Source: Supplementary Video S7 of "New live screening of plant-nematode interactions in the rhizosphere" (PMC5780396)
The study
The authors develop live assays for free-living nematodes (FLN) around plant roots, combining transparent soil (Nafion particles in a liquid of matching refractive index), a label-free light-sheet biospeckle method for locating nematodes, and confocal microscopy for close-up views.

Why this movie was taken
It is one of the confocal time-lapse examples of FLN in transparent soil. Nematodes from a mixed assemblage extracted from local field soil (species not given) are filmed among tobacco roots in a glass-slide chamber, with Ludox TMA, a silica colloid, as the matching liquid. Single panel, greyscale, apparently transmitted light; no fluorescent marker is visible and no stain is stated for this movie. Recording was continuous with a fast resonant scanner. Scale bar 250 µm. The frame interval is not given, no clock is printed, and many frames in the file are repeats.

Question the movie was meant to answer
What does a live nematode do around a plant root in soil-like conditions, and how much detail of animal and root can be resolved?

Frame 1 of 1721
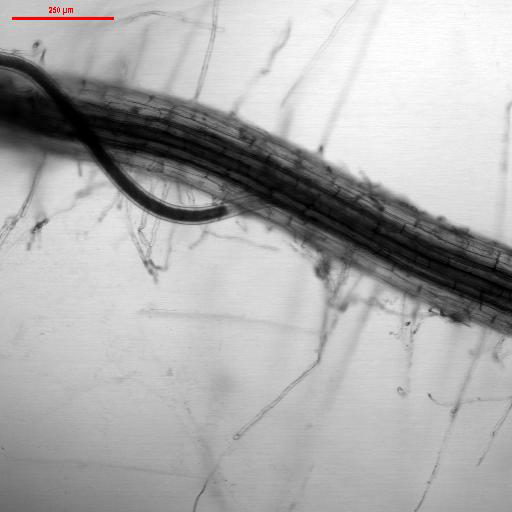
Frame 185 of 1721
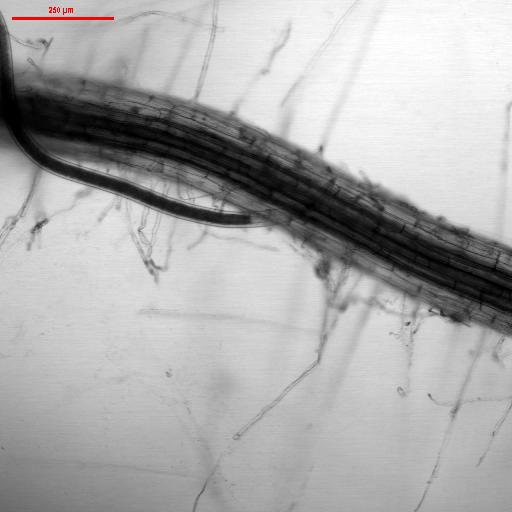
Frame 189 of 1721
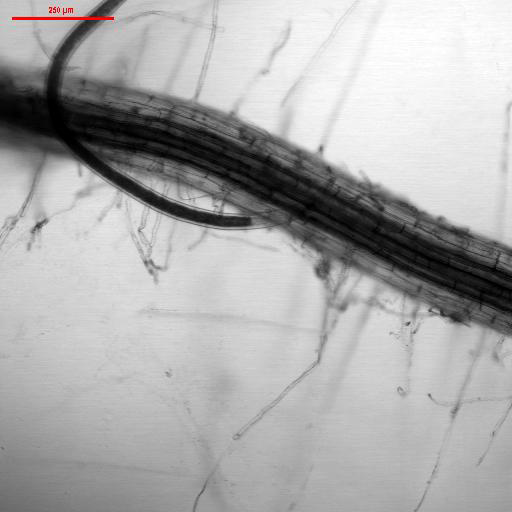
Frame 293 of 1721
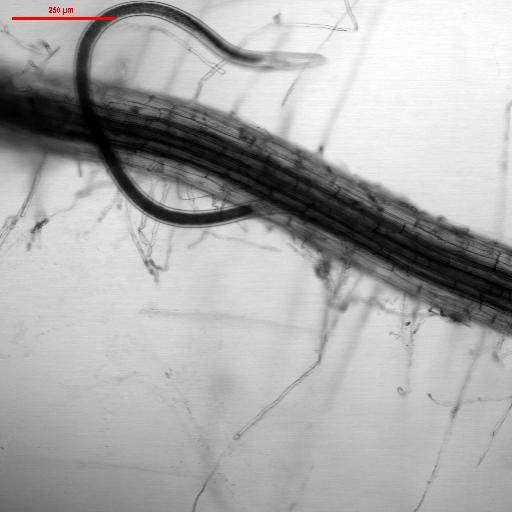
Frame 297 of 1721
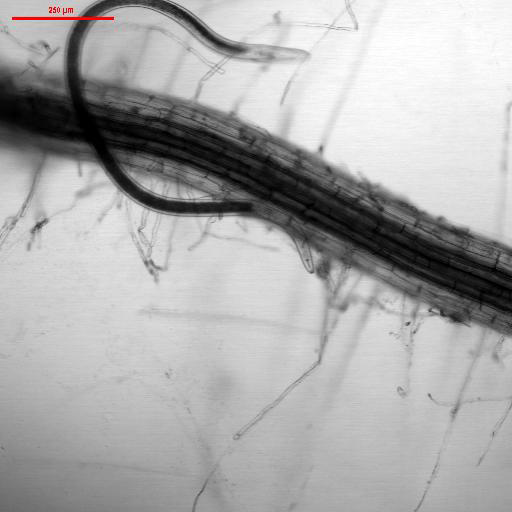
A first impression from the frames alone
The hair's two bends look like persistent hinges that the animal hides, rotates and reveals, rather than an erased kink and a new knee. In frame 1 the hair has a sharp kink, then a straight segment ending at a small ring-like spot, beyond which it continues out of focus. The kink seems lost when the trunk covers that stretch (about 787-1573). At 1593, once the trunk clears it, a sharp angle reappears beside the crumpled tuft, followed by a straight segment to a similar ring. By eye the kink-to-ring length is about 270-285 µm in both frame 1 and frame 1593. The knee first obvious at 1453 lies at or next to that ring, where the hair already left the focal plane in frame 1. This revises the summary, which said the old kink was lost and a knee was new. Inference: these are fixed weak points or set bends in the tubular wall, so contact mainly turns rigid segments about existing joints. A living turgid hair would be expected to flex more evenly, so the hair may be dead, damaged or locally weakened before this contact.

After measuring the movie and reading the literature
A root hair's bend opens and later reappears
In one movie of one tobacco root hair, a sharp bend straightens in full view as a nematode pushes past, an angle of opposite sense later stands at about the same distance from a landmark, and a second bend appears farther out.

What cannot be shown comes first. The case rests on one hair, one animal and one movie, and the key test, following the bend continuously from frame 811 to 1591, cannot be run because the stretch is hidden.

A large nematode crawls along a tobacco root and pushes a tuft of hair bases. One long hair below the tuft is sharply bent from frame 1. The first reader proposed two lasting hinges which the animal hides and reveals.

The upper bend lies 286-303 µm from a small ring in frames 1-664 and turns 35-47° up to frame 640. It then opens to 21° at 664, about 8° at 688 and 1-2° at 715-730, in clear view. That meets the reader's own refutation test. Yet at 1591-1621, in 5 of 5 measured frames, a sharp angle stands 274-279 µm from the hand-placed ring, now turning the other way by 76-80°. A crease that opens and refolds near one place fits; a different point caught on tuft debris is also possible.

The lower knee is not at the ring. It lies 124-138 µm beyond it. Fits before 1453 give only -5, -5 and +3°; then -21° and -48°. Two early values share the later sign, so a faint earlier bend is not excluded, but the marked knee is new in view. It partly reopens to 24° at 1720. Below it the thread hardly moves, so buckling of a slackened thread is plausible but untested.

Is the ring a real landmark? While the hair slides lengthwise at 676-811 the ring travels with it, unlike a fixed focus crossing. But the step in width is weak, and a second hair in Fig. 6c shows a similar end.

The source paper's Fig. 6c shows this same root and hair, probably later. The apex-to-ring length there is about 202 µm rather than 275 µm, although two landmarks confirm the scale. This is the strongest measurement against a fixed fold point: the fold moved, the hair tilted, or the landmark changed. The figure also shows one more sharply kinked hair on the far side of the root; whether an animal touched it is unknown.

The Percoll root movie shows smooth hairs but is no controlled comparison. Nothing tests whether the hair is alive. The paper passages read do not discuss hair bending. The nearest opened work is controlled buckling of Arabidopsis root hairs. Thin tubes folding and refolding is ordinary mechanics; one filmed instance beside a moving nematode is the modest addition.

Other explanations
1. Lasting fixed hinges, hidden and rotated (first reader), about 10%. For: matched upper distance; two of three early fits at the lower site show a 5° bend of the later sign. Against: upper bend opens to 1-2° in view; Fig. 6c length differs.
2. The late angle is another point of the hair, draped over or caught on tuft debris, and the matched distance is chance, about 25%. For: 202 µm in Fig. 6c, reversed turn, a thin dark limb running to the tuft. Against: agreement within about 5%.
3. The ring is only a focus crossing, so distances from it mean little, about 15%. For: a similar end in a second hair, weak width step, varying apex-ring length. Against: in 676-811 the ring travels with the hair sliding along its own axis.
4. Splice or drift as full cause, under 5%. No drift. Uneven jumps mean time gaps are possible, so no speed at 1450-1453 is claimed.
5. Dead hair, or a hypha leaving the tube end: compatible with 1-3, not testable here.

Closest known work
Nearest opened: PMC12886323 (passages), growing Arabidopsis root hairs loaded to buckling and treated as pressurised elastic cylinders. Same: root hairs buckle under load. Differs: controlled load, no animal, no reopened crease in the passages read. Source paper PMC5780396 (opened in part): pictures this hair, no comment. PMC11178823 (opened; no match for bend, buckl or kink). PMC5431147 and PMC3439476: abstracts only. Left as new: one filmed case of a hair opening and being re-bent while a nematode passes. My 8 literature searches cover titles and abstracts only, so absence is weak evidence.

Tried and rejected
Ring template tracking failed after 1453 (correlation about 0.6, then drift); its later positions are not used; re-seeded in two windows. Automatic ring search at 1591-1621 returned its range limit; hand positions used. Ridge tracing at 850-904 was too short to test the bend, and the script stopped before 1594. Frame-difference screening found no repeats among decoded frames because noise exceeds the threshold, so repeats were not excluded. Foreshortening as the reason for the short hair at 1300-1435 is undecided: the upper end reaches tuft or root shadow.

